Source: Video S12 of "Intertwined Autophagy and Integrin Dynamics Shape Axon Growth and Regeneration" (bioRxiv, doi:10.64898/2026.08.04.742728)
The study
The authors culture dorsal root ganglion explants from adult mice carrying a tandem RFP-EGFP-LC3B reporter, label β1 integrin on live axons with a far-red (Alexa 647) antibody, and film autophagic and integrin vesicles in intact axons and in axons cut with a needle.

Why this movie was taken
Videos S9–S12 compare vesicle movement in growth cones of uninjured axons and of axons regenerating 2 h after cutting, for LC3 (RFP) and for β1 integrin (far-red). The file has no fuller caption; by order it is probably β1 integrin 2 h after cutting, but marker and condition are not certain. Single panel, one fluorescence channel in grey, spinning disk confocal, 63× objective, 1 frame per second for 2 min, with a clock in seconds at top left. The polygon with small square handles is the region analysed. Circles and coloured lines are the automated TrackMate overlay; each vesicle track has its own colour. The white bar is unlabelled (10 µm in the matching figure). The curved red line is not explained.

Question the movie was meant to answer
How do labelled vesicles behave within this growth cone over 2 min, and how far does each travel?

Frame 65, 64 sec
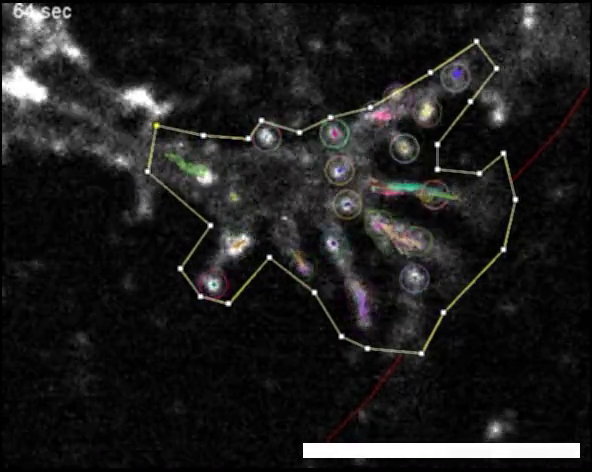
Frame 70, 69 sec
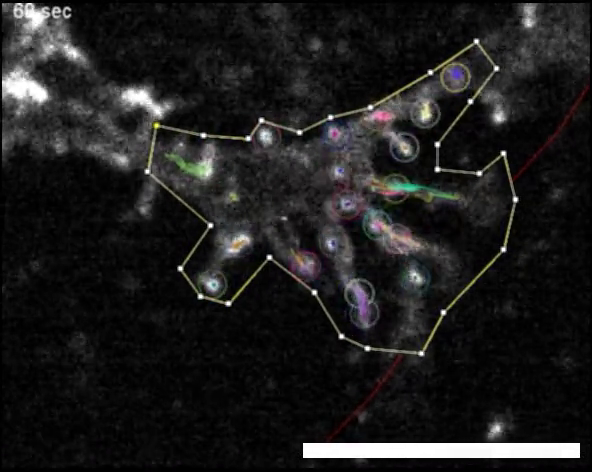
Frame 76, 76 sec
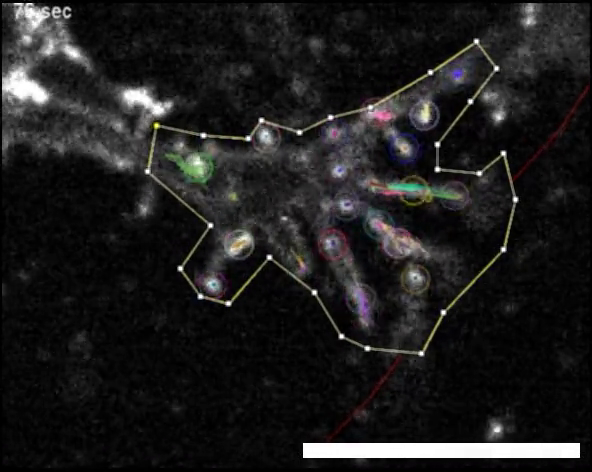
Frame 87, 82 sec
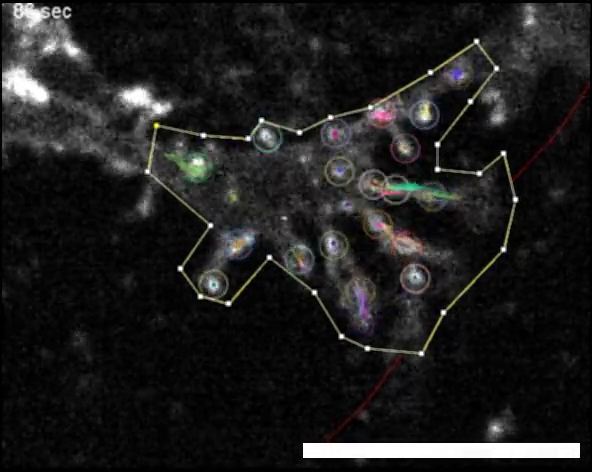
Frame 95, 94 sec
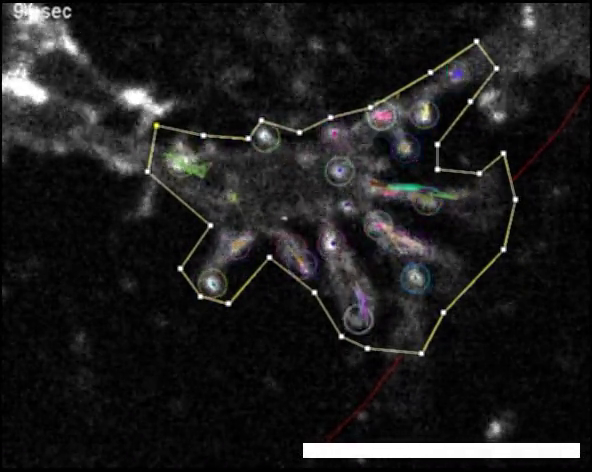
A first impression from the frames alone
Single lines of label open into two-edged outlines between fixed base and tip puncta. Frames: each projection starts as a narrow line. It then shows two labelled edges around a dim middle while its base and tip puncta stay in place. The longest goes from about 0.45 to about 1.3 µm across near 98-99 s, if the bar is 10 µm. Established: surface integrin on a thin fold or tube looks edge-bright in a thin confocal slice. Inference: membrane is spreading or inflating sideways between integrin-anchored points, without forward advance, over tens of seconds. Filopodia usually extend, sweep or retract, so reversible widening between pinned ends is uncommon. It could be veil formation, osmotic or pressure swelling, two bundled filopodia separating, or local lift through the focal plane.

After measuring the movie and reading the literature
Thin growth-cone fingers widen sideways and can narrow
In one nerve tip filmed after cutting, three of three measured finger-like projections about doubled in width at different times; one fully narrowed again, one partly, and one had narrowed before it reopened, which most resembles ordinary small membrane sheets spreading along filopodia, though the mechanism is untested.

Tests not available come first. Whether these are veils, folds, unzipping filopodia or swollen tubes needs a z-stack, membrane dye or actin label; none exists here. The full pattern was also absent from 4 of 4 other beta1 movies opened.

The observation itself is real. In one growth cone labelled for beta1 integrin, the 'after cut' field of Fig. 5C, 3 of 3 measured projections change width. The middle one goes from 0.46 to 1.14 µm and back; the longest from about 0.55 to 1.25 µm and partly back; the neck-side one from 0.62 to 1.29 µm by the end. At their widest, each shows two labelled edges about 0.7 µm apart with a 23-41% dip, and the dip survives on a stretch of the longest with little overlay.

The reader was partly wrong. The neck-side projection starts open, closes and reopens, and widens mainly in its outer part. Only the middle one completes a narrow-wide-narrow cycle. The longest shortens by 0.4-0.5 µm, and the ends of the middle one were not measured, so 'pinned ends' holds only approximately.

Drift is at most 0.05 µm. Stationary puncta keep their width, and the projections peak at frames 76, 98 and 116, so a global focus change is unlikely. Local tilt is not excluded.

I favour small lamellipodial veils along filopodia (65%, inferred). Rim-bright lamellae in Fig. 1C and S3 show that two edges need no hollow tube, and S2 shows a sheet filling beside a branch. Against this, summed label follows width well only in the middle projection (r = 0.85; longest 0.73, neck-side 0.36), and the longest was almost as bright while narrow early on. Separation of two filaments remains a serious rival for the neck-side one. A side filopodium in S2 draws a similar oval.

Nothing ties the event to injury: related widening or narrowing occurs in S2 and in S11 before cutting (2 of 4 movies).

The paper plots only vesicle displacement for this experiment. Nearest known: lamellipodia cycling beside integrin filopodial adhesions in fibroblasts (PMC4167701) and 86.5 s lamellipodial cycles in DRG growth cones (PMC4713067). What remains new is a two-edged integrin outline timed in single projections of one cone. Interest is low.

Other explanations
Two filopodia, or a shaft and a side branch, separating and rejoining (about 15%). For: thin crossing lines in the kymographs; in S2 a swinging side filopodium draws a similar oval; label nearly conserved in the neck-side one. Against: middle and longest open along most of the shaft, and the middle's label triples. For the neck-side one, which opens mainly in its outer part, this rival is stronger.
Tilt or lift of a fold through the focal plane (about 12%). For: single plane; DRG lamellipodia lift. Against: stationary puncta keep their width, so it must be local. Not excluded.
Osmotic or pressure inflation (about 4%). Against: neighbours in one cone open at different times, with one-sided edge movements.
Overlay, compression, drift or global focus (about 4%). Against: checks. Overlay still hides part of the shafts, especially the outer part of the longest.

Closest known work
Nearest: PMC4167701 (opened, passages): lamellipodia protrude (38 s) and retract (28 s) by about 1.2-1.3 µm beside beta3-integrin filopodial adhesions in fibroblasts. Same: reversible membrane movement beside lasting integrin sites, tens of seconds, about 1 µm. Differs: fibroblasts, beta3-GFP, sheet overruns the filopodium.
PMC4713067 (opened, passages): DRG growth-cone lamellipodia cycle every 86.5 s and lift vertically. Same: DRG growth cone, time scale. Differs: developing neurons, no integrin label, no widening of single projections described in the passages read.
PMC2639383 and PMC3791455 (not opened; search abstracts): Arp2/3 puncta in filopodia; filopodium followed by local lamellipodium.
Left as new: only the two-edged beta1 outline of single projections, with times and widths, in one adult DRG growth cone after cutting.

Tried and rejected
Drift, repeated frames and global focus. Overlay as sole cause of the dim middle. Half-maximum widths, unreliable with two peaks. Threshold tip position for the middle and neck-side projections, saturated. An oval kymograph in S2, which was a side filopodium and is not counted. 'Label rises with width' as a general rule: holds well in 1 of 3 only. Injury specificity: unsupported, since related widening occurs in S2 and S11.
Other measurements against or unsettling: the base punctum of the longest varies in peak from 106 to 169, the lower-right punctum brightens from 106 to 158 before any late opening, a left punctum fades from 155 to 89, and core label falls from 59.5 to about 37-40, so intensity is not stable enough to prove membrane addition.

